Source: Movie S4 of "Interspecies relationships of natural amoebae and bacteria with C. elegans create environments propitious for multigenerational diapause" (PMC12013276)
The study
The authors isolated four bacteria (Comamonas, Stenotrophomonas, Chryseobacterium, Rhodococcus) and an amoeba, Tetramitus, from a natural soil and moss sample. They culture these microbes with the nematode C. elegans and follow growth, feeding, reproduction and development over many generations.

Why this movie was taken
It belongs to the part on direct encounters between nematodes and amoebae. Non-anaesthetised C. elegans were mounted with bacteria and Tetramitus on a microscope pad (2% agarose under a coverslip) and filmed live. Tetramitus occurs as motile trophozoites and as immobile cysts; both motile and non-motile amoebae were present in these preparations. It is a single panel of transmitted light, apparently DIC, with no fluorescent marker; the colour carries no label. The related counts were made at 400x magnification. The nematode strain and stage, the bacteria in this particular mount, the frame interval and the scale are not stated, and no clock or scale bar is visible in the first and last frames.

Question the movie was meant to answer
How do the amoebae and the nematode behave when they come close to or touch each other?

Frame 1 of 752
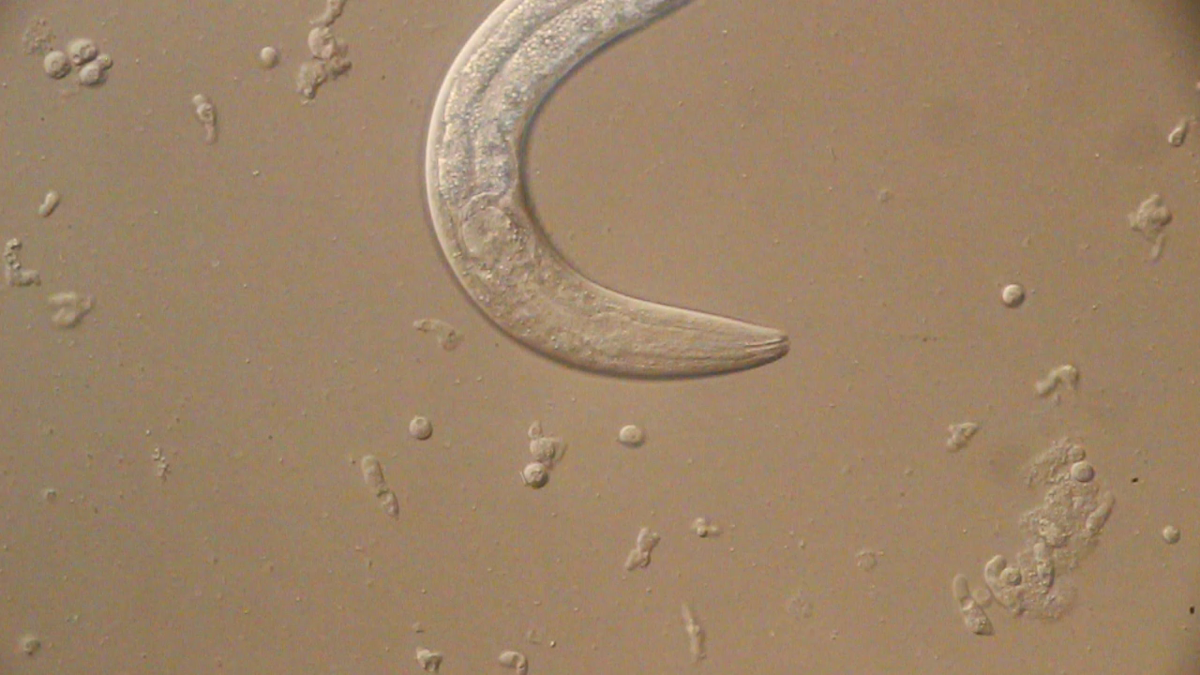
Two bacterial grazers share this pad: a C. elegans and a population of Tetramitus amoebae. The worm feeds with its pharynx, a muscular tube that sucks in suspended bacteria, traps them and crushes them in the terminal bulb before passing them to the intestine. Tetramitus trophozoites crawl by pushing out cytoplasm-filled lobes and engulf bacteria by phagocytosis, whereas cysts are walled, resting and immobile. The two could therefore compete for food, ignore each other or interact directly. The movie asks what happens at contact: whether the worm withdraws, pushes past or ingests amoebae, and whether amoebae attach to or avoid its cuticle.

At the start, the worm's head lies free, with the cuticle-lined mouth cavity visible at its tapered tip. A rounded structure at the body bend is probably the terminal bulb, followed by granular intestine, and the outline looks smooth and intact. Elongated or irregular amoebae, probably trophozoites, are scattered around it, while smooth, round, refractile cells are probably cysts, although a rounded trophozoite could look similar. Several cells cluster in a clump of debris ahead of the head. One elongated amoeba lies close to the outside of the bend, but none clearly touches the mouth. Motility and pumping cannot be judged from one frame.

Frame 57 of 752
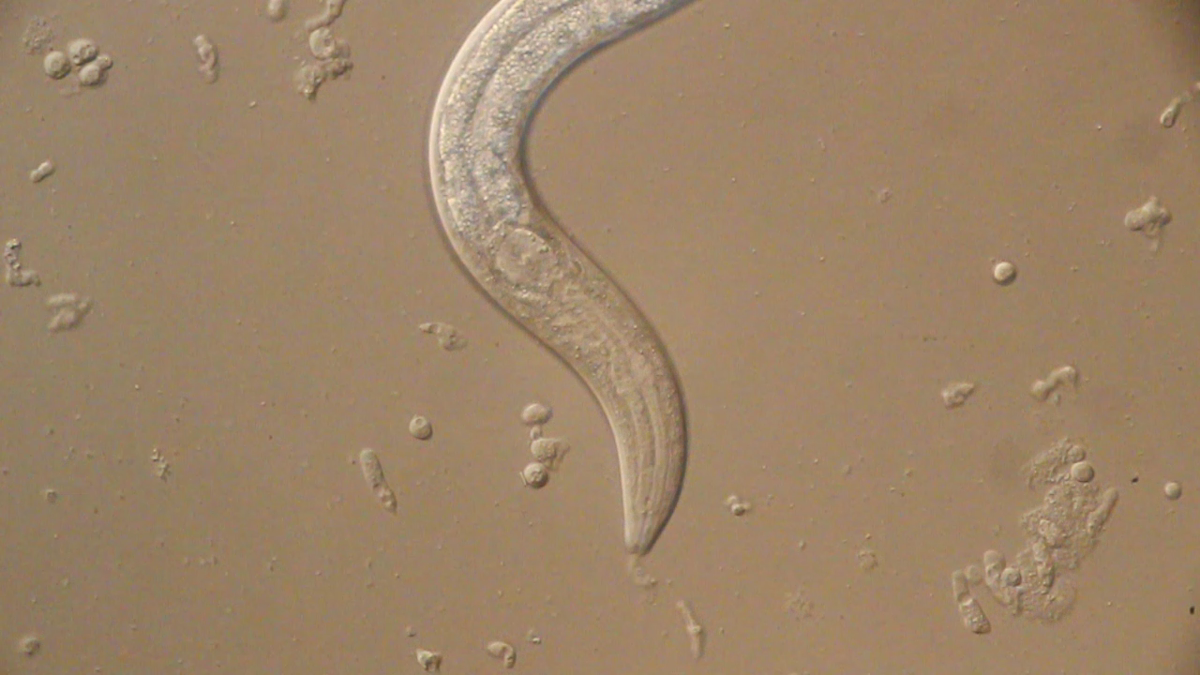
The worm sweeps its head in a wide arc and, at the end of it, takes an amoeba into its mouth. The head first curls slightly further inward, then swings to the opposite side and ends in an S-bend, as body-wall muscle shortens on one side while the other relaxes around the pressurised body. The front of the intestine and the gut behind it slip headward along the body's own curve by a little under half a body width, so the worm also slides forward.

The sweep brings the lips onto a lobed amoeba at about frame 49. Its near lobes flatten against the mouth, by frame 53 only a small remnant shows at the lips, and by 55 nothing is left outside. Vanishing at the mouth this fast, with its old place empty, points to pharyngeal suction. At 57 a strand and loose granules appear just outside the lips where nothing lay before, so the cell was probably ruptured and part of its contents expelled. Fluid normally leaves through the mouth during feeding (PMC6718421), and worms can also spit (PMC8331187); the frames do not separate these. No swallowed body can be followed down the pharynx, and the worm does not recoil.

A rounded cell in the path is shoved into a neighbouring cluster before the head clearly reaches it, probably by displaced fluid. Farther away, some cells shift while others stay put.

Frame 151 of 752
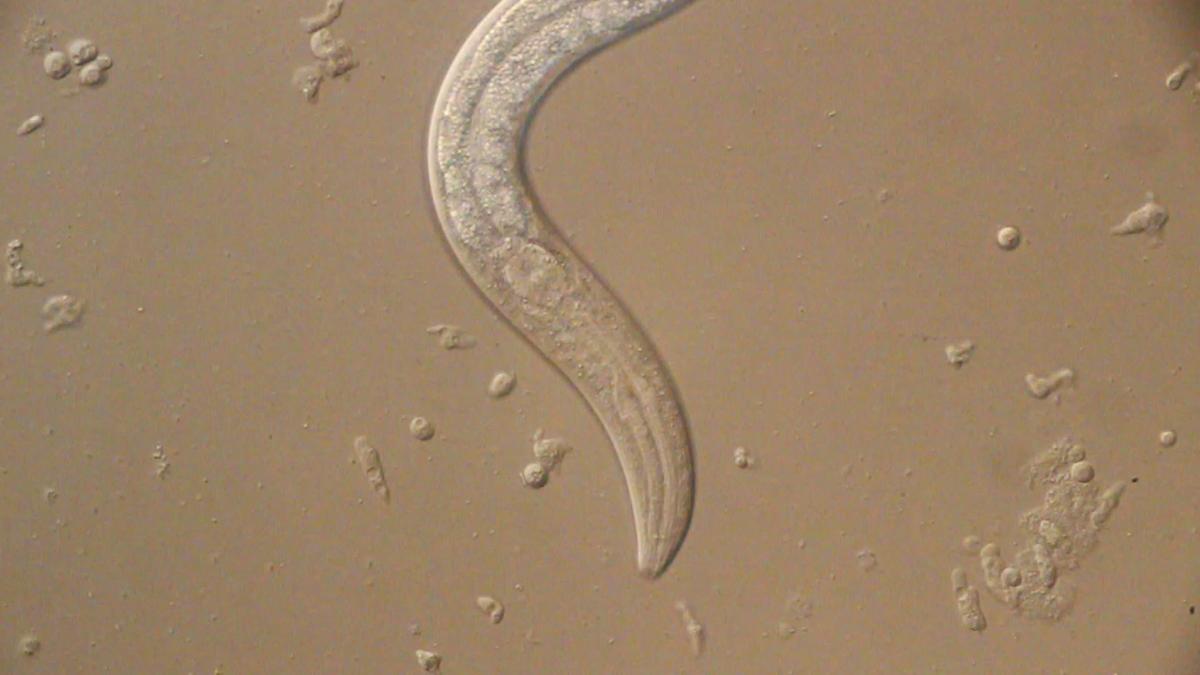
The worm finishes with the amoeba remains at its mouth and then goes back to scanning. The granules just outside the lips are still there at frame 59 but almost all gone by 61, probably drawn back in, although dispersal cannot be excluded. A small fleck sits at the lips until about 65, and a faint smear leaves the mouth at 67 and stays behind as the head swings off. No intact amoeba reappears, which supports ingestion over brushing aside.

The head then swings away from the nearby cell cluster, back, out again and back once more, through alternating muscle contraction, while the body creeps headward only slightly. The first swing away comes only after the remains have cleared, so it need not be a withdrawal.

Several amoebae, both smooth round cells and elongated ones, move in the same general direction whichever way the head swings. One of them gradually leaves the cluster beside the worm. Such shared motion suggests slow flow under the coverslip carrying loosely attached cells. Clearer evidence of activity comes from irregular amoebae that stay put but change outline, one drawing out a pointed extension; these are probably attached trophozoites remodelling their actin cortex.

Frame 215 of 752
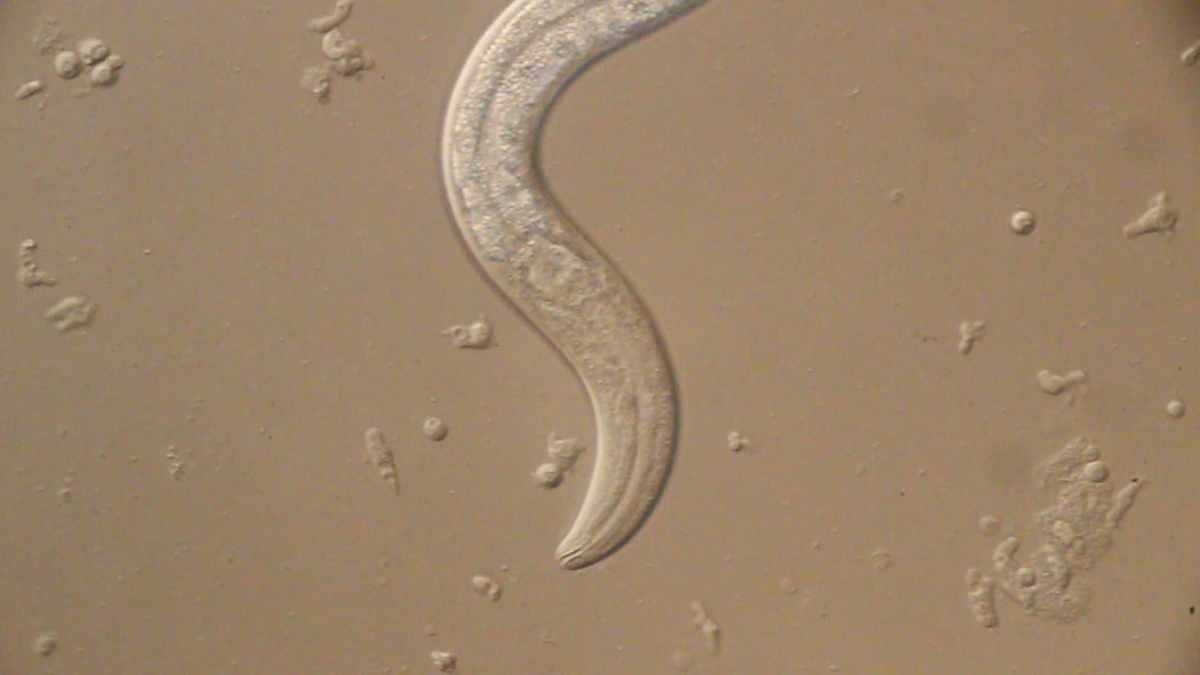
The worm continues its local search, now bending its head toward the paired cells on its concave side, probably by contracting muscle there. The bend deepens quickly, relaxes part-way, then deepens again, while the body behind the terminal bulb hardly advances. The head comes close beside the pair, but the lips point past it; the pair stays put, and neither ingestion nor recoil is visible.

A round cell beside the pharynx moves toward the irregular amoeba near the body bend, fastest as the head first swings in, and ends touching or overlapping it. Fluid displaced by the head probably carried it, although a rounded trophozoite moving by itself is possible. The amoeba stays in place and seems more compact afterward, but nothing shows adhesion or engulfment. On the worm's other side, several round and irregular cells drift gradually while the debris clump does not, supporting slow flow past firmly attached material. The late shift shared by worm, clump and cells is mount movement, not migration.

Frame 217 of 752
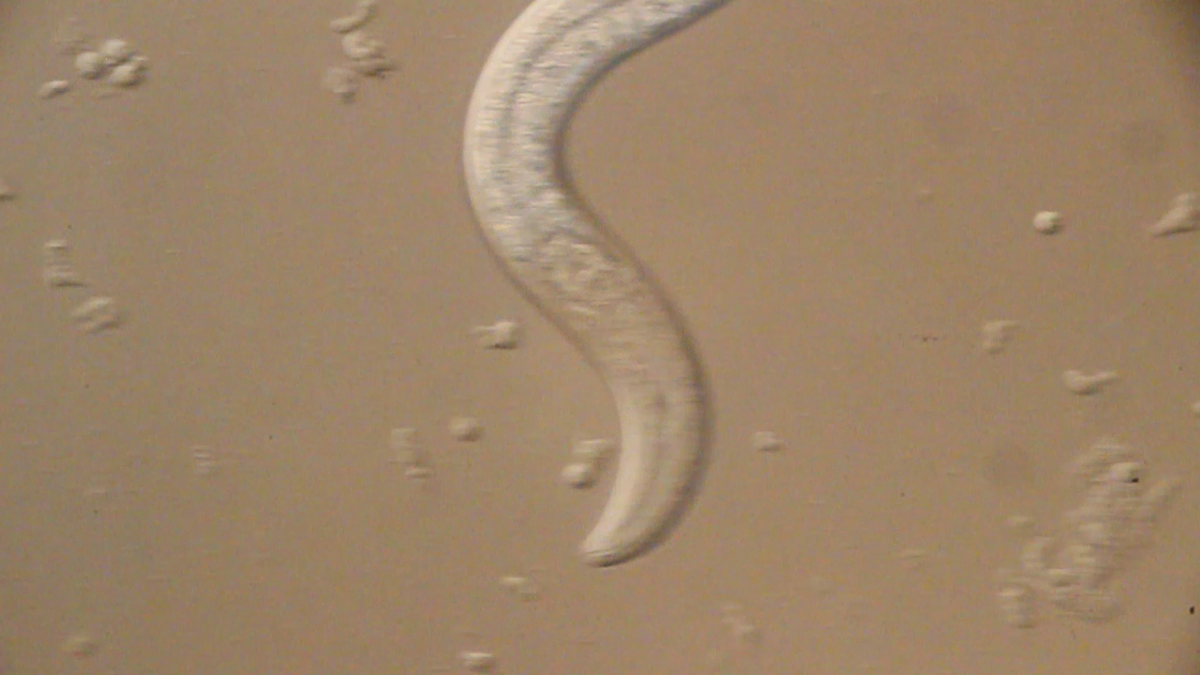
Neither the worm nor the amoebae visibly changed over these two frames. The worm, debris clump, attached amoebae and loose round cells all shift in the same direction by nearly the same amount, so the mount or camera moved; this is neither crawling nor the slow flow described earlier, which left the clump behind. The worm holds its S-bend with the head curved toward the paired cells, suggesting that the muscle contraction on that side is maintained. The pair keeps its place beside the head, and the lips still point past it, with no ingestion, recoil or new contact.

The irregular amoeba near the body bend keeps its compact body and thin projection, and the gap between it and the cuticle is essentially unchanged. Softer, shorter-looking amoebae elsewhere reflect motion blur, so they are not evidence of rounding or encystment. The same blur hides the terminal bulb, and pumping cannot be judged.

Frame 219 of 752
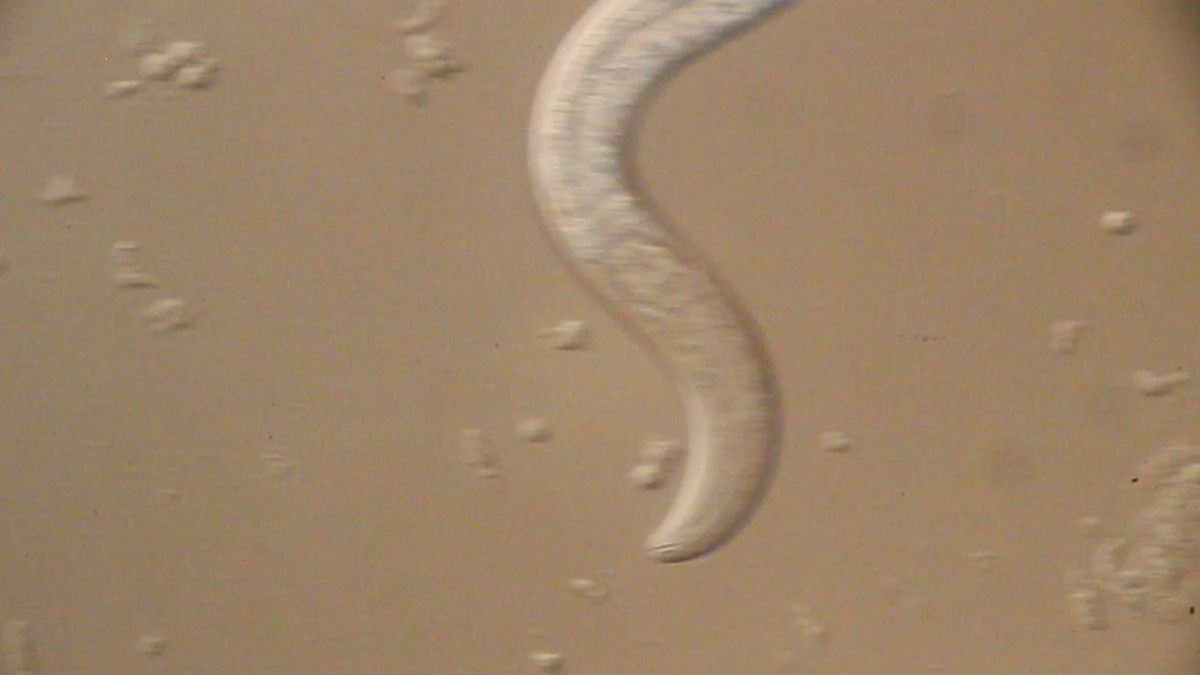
The worm is probably curling its head inward very slowly, while the amoebae do nothing measurable. The whole preparation is still being shifted: the worm, the attached amoebae, the loose round cells and the debris clump all move together by almost the same distance, so the large displacement is again mount or camera movement and not crawling or flow.

Relative to the paired cells, the lips edge inward by a few per cent of a body width while the terminal bulb keeps its place. The step is barely larger than the blur, but it has the same direction as the change in the interval before, as expected if body-wall muscle on the concave side of the head goes on shortening. The paired cells stay beside the head without being taken in or pushed away, and the worm does not recoil from them. The irregular amoeba at the body bend keeps its thin projection and its gap from the cuticle, so closeness alone has not drawn a visible response from it in this brief interval. Blur still hides any pharyngeal pumping.

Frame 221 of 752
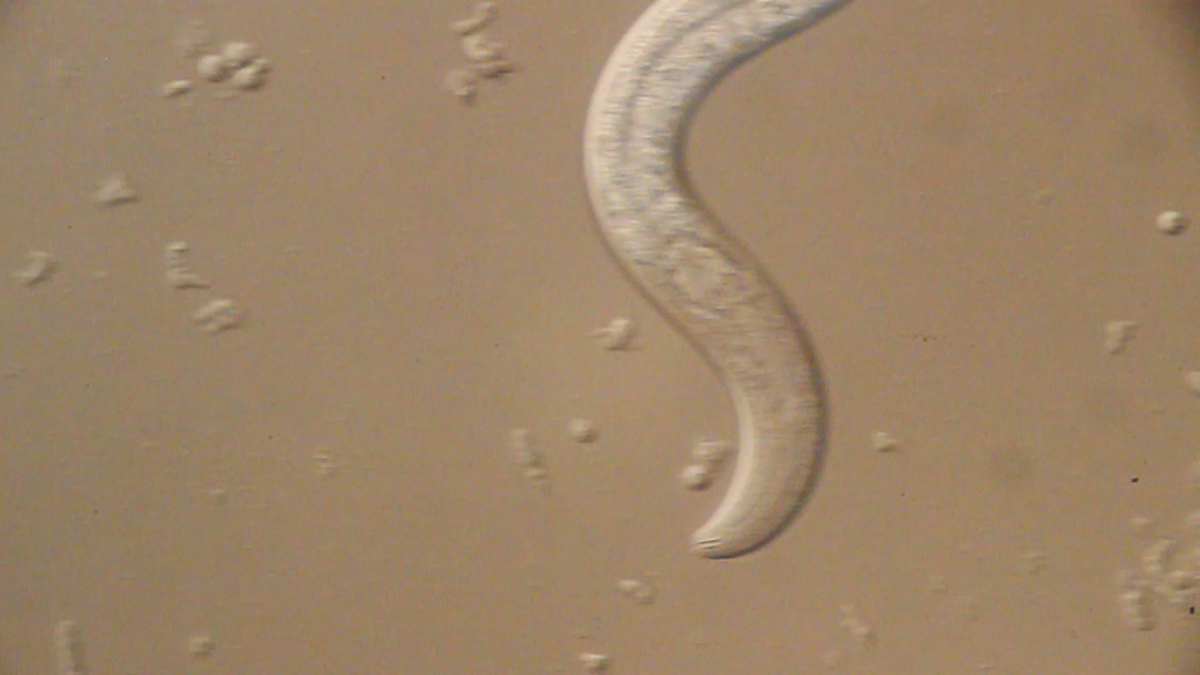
The worm keeps curling its head slowly inward, probably through continued shortening of muscle on the concave side, while the amoebae do not visibly respond. The worm, attached amoebae and loose cells are still carried the same way together by mount or camera movement, with no sign of crawling.

Relative to the paired cells, the lips draw in by several per cent of a body width while the terminal bulb stays level with its neighbours, so the bend tightens without the body advancing. The lips still point past the pair, which is neither displaced nor swallowed. The irregular amoeba at the body bend keeps its thin projection and its distance from the cuticle.

As the motion blur eases, irregular outlines reappear on several amoebae, supporting the earlier view that their softer look was not rounding or encystment. The worm's rounded terminal bulb is also visible again, just ahead of the granular intestine, but no grinding movement can be followed, so pumping remains unresolved.

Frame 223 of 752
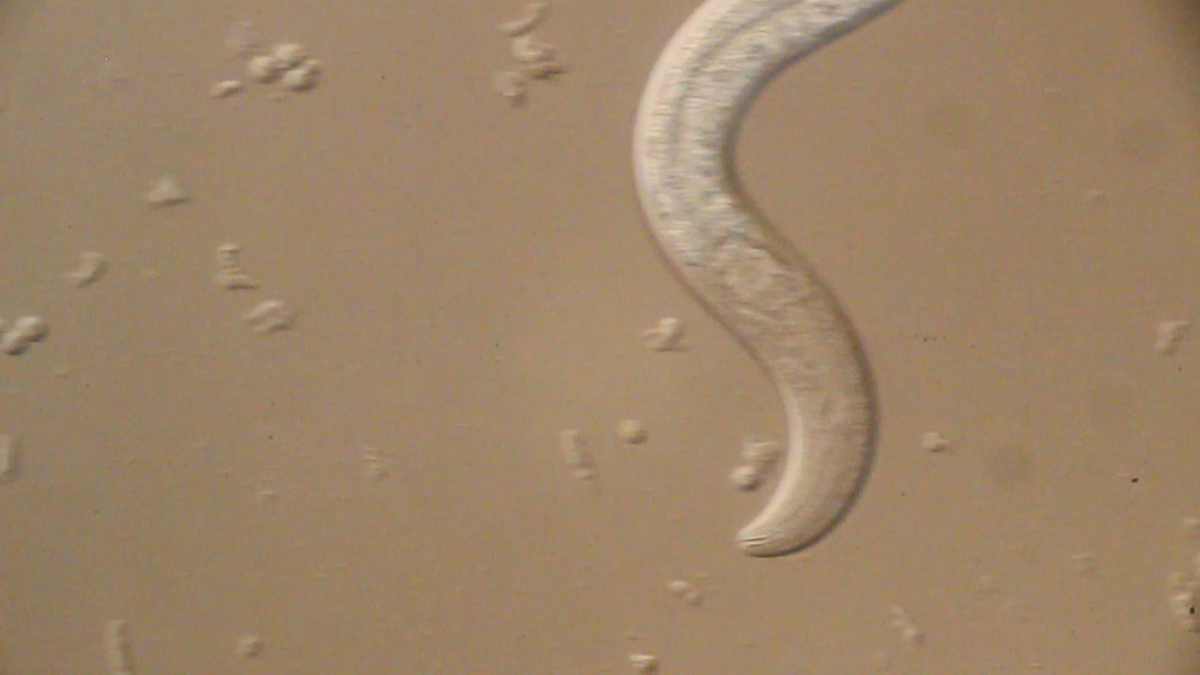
The worm is probably still tightening its head bend slowly. Against the attached amoebae, which the moving mount carries along together, the body and terminal bulb keep their place while the lips lag slightly and draw inward. The step is small, but it continues the direction suspected in the last two intervals, so a gradual contraction of head muscle on the concave side now looks more likely than blur alone. It is much gentler than the earlier sweeps.

The paired cells beside the head keep their position relative to the other amoebae, so this slow curl does not displace them, and the lips still have not reached them. The irregular amoeba by the body bend retains its projection and its gap from the cuticle, showing no approach or retreat. Amoebae appearing at one edge, and the round cell lost at the other, were carried by the mount and did not migrate. Pumping still cannot be judged.

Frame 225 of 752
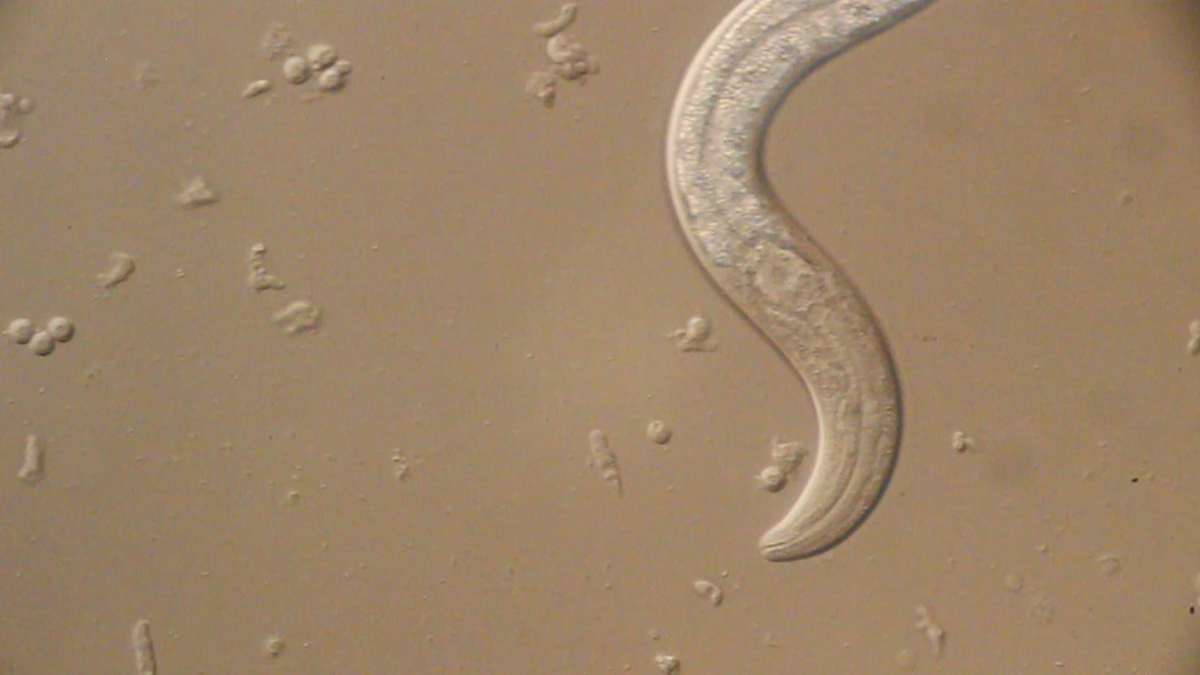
The worm's slow head curl reaches its end here while the mount is still being carried along. The lips move a little further sideways past the paired cells but now also edge forward, so the inward curl is easing. Since frame 215 the lips have crossed about a quarter of a body width relative to the pair, while the terminal bulb and the cells around the head kept their spacing. Muscle on the concave side has therefore probably been shortening throughout, and camera movement alone would not leave such a change.

As blur clears, the amoebae's states are easier to judge. The compact cell beside the body bend now looks like a round cell against a flatter, irregular one, so its earlier "compaction" was probably the loose round cell coming to rest there. The pair beside the head likewise seems to combine one round and one irregular cell. Elongated amoebae, one with a thin tail, fit the slug-like trophozoite form, but none visibly crawls in this interval. The worm's terminal bulb and gut are distinct, though grinding still cannot be followed.

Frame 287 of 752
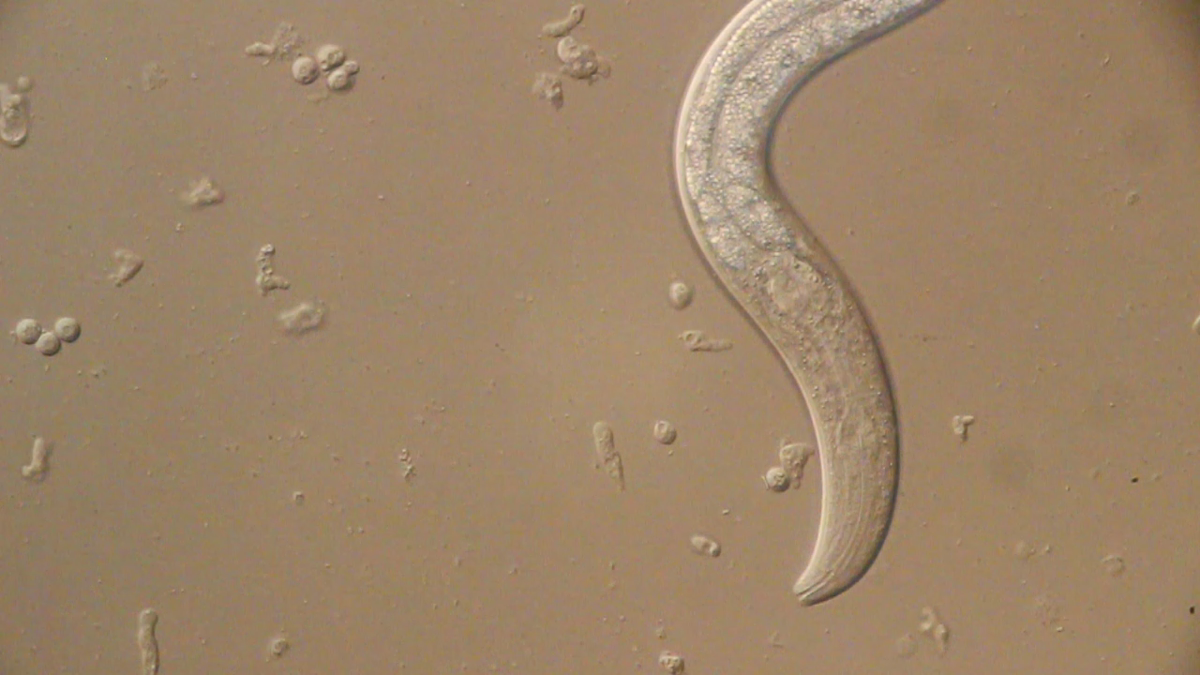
The worm releases its head bend and then bends back again, another cycle of local search in which tension probably passes from muscle on the concave side to the opposing muscle and back. The head swings away from the paired cells, most quickly early on, passes slightly beyond straight, then curls back partway late in the interval. The terminal bulb shifts only slightly headward, so there is little net advance. The pair stays put through both strokes, so this looks like spontaneous scanning and not avoidance; no cell enters the mouth.

Beside the body bend, the round cell separates from the irregular amoeba and keeps drifting tailward even as the head returns, so its rest there was temporary, with no lasting adhesion or engulfment. The oval cell near the lips and a few other loose cells drift the same way, supporting slow flow. The irregular amoeba keeps its place but lengthens toward the worm, probably an attached trophozoite extending a lobe, though it makes no contact.

